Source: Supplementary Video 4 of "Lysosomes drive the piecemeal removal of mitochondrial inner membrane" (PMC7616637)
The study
The authors use super-resolution live imaging of cultured cells, mainly immortalised mouse embryonic fibroblasts (MEFs), to study how the compartments of mitochondria (outer membrane, inner membrane, matrix) are remodelled, and how mitochondria relate to lysosomes.

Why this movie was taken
It is one of two live recordings of mitochondria and lysosomes together, with no stress treatment mentioned. The cells express mito-BFP (mitochondrial matrix). MitoTracker CMXRos, used here as an inner-membrane label, is magenta; lysosomes loaded overnight with fluorescent dextran and then chased for 3-5 h are green. Left panel: merged colours; mito-BFP may be included in blue, but this is not labelled. Right panel: the same field in a heat-map colour scale (dark to white, brighter meaning more signal), showing one mitochondrial channel, probably MitoTracker, though this is not labelled. Airyscan confocal, one image every 5 s according to the methods; 50 frames, so about 4 min if each frame is one time point. No clock or scale bar is visible. The cell type is not stated for this movie; probably MEFs.

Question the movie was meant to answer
How do the labelled mitochondria and lysosomes behave relative to each other over time, and does the distribution of the mitochondrial label change?

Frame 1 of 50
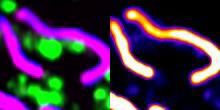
Mitochondria and lysosomes share a small patch of cytoplasm here, close enough to touch. Each mitochondrion is a tube with an outer membrane around a folded inner membrane, which carries out respiration and encloses the matrix. CMXRos accumulates according to inner-membrane potential, and mito-BFP marks the matrix. Dextran taken up by endocytosis and chased marks lysosomes, the acidic degradative compartments. In other work, lysosomes tether to mitochondria, exchange ions and lipids, mark fission sites and digest mitochondrial material. This recording asks whether proximity comes with movement or redistribution of mitochondrial label.

At the start the mitochondria are unfragmented, smooth tubules with strong CMXRos, so they were probably well energised when loaded. The longest one carries less label in the stretch behind its free tip, which may reflect local differences in cristae, potential or focus; saturation elsewhere hides finer variation. A large lysosome and a smaller neighbour abut this tubule, and faint dextran lies at the tip of the shorter one, though proximity does not prove tethering. Weak mitochondrial-channel signal coincides with some lysosomes but hardly with the largest, so dextran bleed-through alone is unlikely; free dye or earlier-delivered material are possible. The one-sided mito-BFP fringe is probably channel offset, not matrix separating from membrane.

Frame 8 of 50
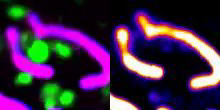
The mitochondria are being bent and are redistributing their inner-membrane label while staying in one piece. Over these 35 s or so the large lysosome shifts toward the shorter mitochondrion and comes to lie between the two tubules. In the last interval the longer one forms a sharp kink pointing at it. A tether under load could do this, but so could motors or ER pulling on the tubule.

CMXRos is patchy in a moving pattern: the weak stretch of the longer tubule shifts, briefly flanks a bright bead, and then the kink itself brightens. That makes the fixed regional difference I suggested at the start less likely; cristae or membrane are probably rearranging, though tilt out of focus could contribute. The shorter tubule gains a thin, weakly labelled waist that persists, beside faint dextran. It may be an early constriction, but label remains continuous, so division is not shown. A small lysosome meets its underside only briefly before moving along it.

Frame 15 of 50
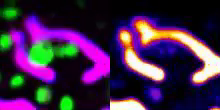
The longer mitochondrion is drawing out a side projection at its kink, so the deformation now looks like a sustained local pull rather than a passing bend. The kink broadens into a CMXRos-bright wedge whose point reaches the large lysosome, while the adjoining stretch thins and dims. Inner membrane may be shifting into the wedge. Continued contact strengthens the case for a tether, although a motor or ER pulling at the same site remains possible.

The large lysosome stays against the shorter mitochondrion too. The faint dextran body beside it stops being a separate object as the large lysosome's outline merely regains its earlier size, so overlap is as likely as fusion. The shorter tubule's waist persists as the bead beyond it becomes smaller and rounder, still joined by label, so division remains unproven.

A lysosome bearing a faint CMXRos spot meets this tubule's opposite end for about 20 s, the spot at one point stretching toward the tip, then separates. The spot was there beforehand but leaves roughly a third to a half brighter, without excess mito-BFP. Pickup of inner membrane without matrix would look like this; so could captured free dye or two faint spots merging, so transfer is not shown.

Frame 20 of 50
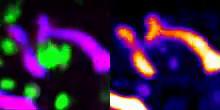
Both mitochondria start to lose CMXRos unevenly while keeping their mito-BFP matrix. In the shorter one the bead falls to about half its label within 10 s and the loss spreads through that half, leaving the opposite half brighter; the bead then partly rebounds. The longer one dims later, mainly at its kinked end. The loss sets in abruptly after about 75 s of steadier label, and a faint CMXRos haze fills the nearby cytoplasm at the same time, peaking near 90 s. Steady bleaching alone explains this poorly, though saturation could hide earlier fading. Local depolarisation with dye escape, inner-membrane rearrangement or a focus shift could contribute. In other work some cristae depolarise while neighbours in the same mitochondrion do not (PMC6856616), but CMXRos also binds covalently (PMC11083894), so it does not report potential cleanly.

The shorter mitochondrion straightens and its bead lengthens rather than continuing to round up. The waist persists with faint label across it, so division is still not shown.

A second lysosome draws in and docks against the large one, but the two remain distinguishable and fusion is unproven. Its weak CMXRos spot moves with it and strengthens slightly. The wedge narrows into a forked end whose lower arm still reaches the large lysosome as that organelle shifts, consistent with a tether.

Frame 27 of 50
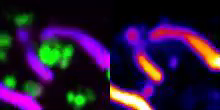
The longer mitochondrion resolves its fork. Its upper arm shortens and merges into the tubule within about 15-20 s, leaving one smooth end curved over the large lysosome. Membrane tension probably draws the projection back once the pull there eases. The end stays beside the lysosome, so a tether remains possible, but the pull on the upper arm probably came from elsewhere, such as a motor or ER.

CMXRos loss now reaches both halves of the shorter mitochondrion and extends along the longer one; the bead, after its brief rebound, falls to about half again. Several lysosomes also lose dextran signal, so focus drift may contribute. The CMXRos spot in the docked lysosome holds steady, however, so uniform bleaching cannot account for the decline unless escaping dye replenishes that spot. The waist fades further without a clear break, and mito-BFP still spans it, so division is unproven.

One lysosome settles between the shorter mitochondrion's opposite end and its thick neighbour. Its CMXRos spot brightens by about half while the dextran fades, arguing against bleed-through and against a simple focus change. The spot lies to one side of the dextran, so it may be a docked vesicle or a lysosomal subdomain. Uptake of inner membrane and capture of released dye both remain possible; transfer is not shown.

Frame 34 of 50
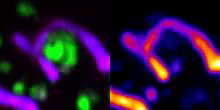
The longer mitochondrion extends its free end around the large lysosome until it meets the shorter one at the waist, reaching it over about 20 s and staying joined there by continuous CMXRos. Mitochondria often fuse tip-to-side in other work, through mitofusins and then OPA1, so this may be fusion, but crossing in depth or docking would look similar. The bead's CMXRos partly recovers before contact, so it was not simply supplied through the junction; bead and opposite half remain linked, giving no evidence of division.

Inside the arch, a dextran-rich lysosome appears beside the longer mitochondrion, then is gone 5 s later as the docked lysosome brightens and enlarges. That suggests merging, which overlap could mimic. The enlarged lysosome then curves around the large one, while the overlying mitochondrion thins and dims, perhaps stretched.

The thick neighbour now loses CMXRos too, so the decline is shared by the mitochondria in view, yet the lysosomal CMXRos spots do not fade with them. Uniform bleaching is therefore not enough, unless released dye collects in lysosomes. The small labelled lysosome separates from both mitochondria with its spot still bright, so the earlier gain was not just blur from its neighbours. Two other CMXRos spots, each seen once with little or no dextran and no mito-BFP excess, could be mitochondria-derived vesicles.

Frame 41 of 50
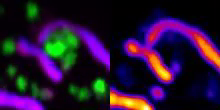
The two mitochondria loosen their junction without fully letting go. Broad CMXRos continuity holds for about 10 s, then the longer one's tip draws back from the waist, but a narrower bridge with weaker CMXRos and some mito-BFP remains, about 50 s after first contact. Transient fusion followed by separation is known in MEFs (PMC3359327) and would fit, but so would docking or crossing in depth, with blur filling a small gap.

The shorter mitochondrion meanwhile regains CMXRos across its waist and straightens, arguing against division there. In the last 5 s its bead rounds and brightens at a narrow neck, a recovery that bleaching cannot explain. Mito-BFP does not rise with it, so inner-membrane redistribution or restored potential fits better than refocusing, though movement between channel exposures could contribute. A lysosome has lain at the bead's outer end for about 20 s, but this does not show that it causes the change.

The enlarged docked lysosome no longer looks like one body: a bright round lysosome and a paler elongated one become distinguishable beside the large one. This weakens my earlier suggestion of merging; in other cells lysosomes that tether together mostly untether without fusing (PMC9437119). A new arrival could contribute. The small labelled lysosome touches the thick mitochondrion for about one frame and leaves still labelled, with no clear transfer.

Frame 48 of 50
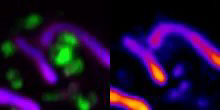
The shorter mitochondrion reverses its beading within about 5 s: the rounded bead lengthens back into a smooth tubule, so the neck was not a step that led to division here. CMXRos in that half then drops sharply over the next interval while the opposite half stays bright. Such a fast, local swing points to potential, inner-membrane rearrangement or focus, on top of the general fading.

The longer mitochondrion's tip swings out to meet the former bead, then withdraws, and by about 220 s the bridge is lost; the tip later curls back toward the waist. The link thus lasted about a minute, which brief fusion or prolonged docking could both give. For about two frames the arch itself dims between a brighter tip and shaft, then evens out, so label shifts along this tubule too.

Beside the large lysosome, a stretched dextran-filled body links the upper and lower lysosomes, then resolves into two separate ones. Fission after brief fusion is plausible, though overlap could mimic it. The large lysosome finally moves away from the shorter mitochondrion, yet the arch persists, so that contact is not needed to hold it.

The small lysosome's CMXRos spot stretches away from the weak dextran body it accompanied, then appears as two dimmer spots, possibly splitting or moving out of focus. The parting favours a docked vesicle over lysosomal contents.

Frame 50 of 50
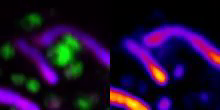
The longer mitochondrion uncurls its free tip in the last 5 s, swinging from the waist toward the dimmer half of the shorter one. The two come very close, but a weaker CMXRos band still separates their cores, so this looks like more probing, with no sign of fusion. The large lysosome barely moves meanwhile, so a motor or ER contact at the tip, or elastic recoil of the bent tubule, is a likelier driver than that lysosome.

The shorter mitochondrion keeps its steep CMXRos difference between halves, about threefold, while remaining continuous, so the uneven label ends without division.

The two CMXRos spots give way to one compact, brighter spot near the thick mitochondrion, now with only weak dextran beside it. This weakens my suggestion of splitting; rapid movement or focus changes explain it better. Nearby, two touching lysosomes separate.

Overall, contacts here are mostly brief and CMXRos shifts within intact tubules. One lysosome-associated CMXRos spot gained signal while next to mitochondria and kept much of it, but its source was not seen, so transfer of mitochondrial material into a lysosome is not shown.

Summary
Mitochondria are continually reshaped by motors, ER contacts and membrane tension, while lysosomes move among them and dock briefly. Here two intact tubules share a lysosome cluster for about 245 s. By 70 s the longer mitochondrion has drawn a CMXRos-bright wedge out to a large lysosome, and the shorter one carries a narrow waist and terminal bead. From about 75 s both tubules lose CMXRos abruptly and unevenly while keeping mito-BFP, as a faint haze of dye passes through the cytoplasm; by 130 s the wedge has resolved into one smooth end. The longer one then arches over the lysosomes and meets the shorter one's waist at about 150 s; a narrow bridge remains at 200 s and is gone by about 220 s. The bead repeatedly loses and regains CMXRos, brightening and rounding at 200 s, then dims again within 10 s without division. The large lysosome gathers smaller neighbours, with possible but unproven fusion. Bleaching may add to the decline, but lysosomal CMXRos spots do not fade with the tubules; the local swings probably reflect potential, inner-membrane rearrangement or focus.

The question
The movie answers this partly. Lysosomes and mitochondria move among each other and touch repeatedly, mostly for seconds; the large lysosome's longer association suggests a tether without proving one (frames 15-41). The distribution of CMXRos clearly changes: it weakens in the bead and the longer tubule's end (frames 20 and 27), partly returns to the bead (frame 41) and ends concentrated in the shorter tubule's opposite half (frame 50). Lysosomal contact is not shown to cause this. Some lysosomes carry CMXRos spots from the start; one spot roughly doubles by about 120 s, beside mitochondrial tips, as its dextran fades. That fits uptake of inner membrane or of released dye, and transfer is not demonstrated. One field, without a potential-independent membrane label or depth information, cannot settle the mechanism.

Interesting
First, the bead loses, regains and again loses CMXRos while remaining part of the tubule (frames 17-22, 27, 41, 50). Its inner membrane may be electrically or structurally semi-isolated; cristae in one mitochondrion can differ in potential (PMC6856616). I am moderately sure of the change and unsure of its cause; TMRM with a tagged inner-membrane protein, imaged in volume, would separate potential from membrane movement and focus.

Second, a small CMXRos spot beside a lysosome brightens in two steps while touching mitochondrial tips, shows no mito-BFP excess, and later parts from its dextran companion (frames 10-14, 22-27, 47-48). It may be an inner-membrane vesicle without matrix, docked on the lysosome, but captured free dye or acid-sensitive BFP loss could look the same. My confidence is moderate for the gain and low for its source; acid-stable inner-membrane and matrix tags with correlative electron microscopy would test it.

Third, the longer mitochondrion's tip joins the shorter one for about a minute, separates, and approaches again (frames 31-50). This could be transient fusion, known in MEFs (PMC3359327), or docking and probing. I am moderately confident of the sequence; matrix photoactivation would detect content exchange, and mitofusin loss would test whether docking needs it.

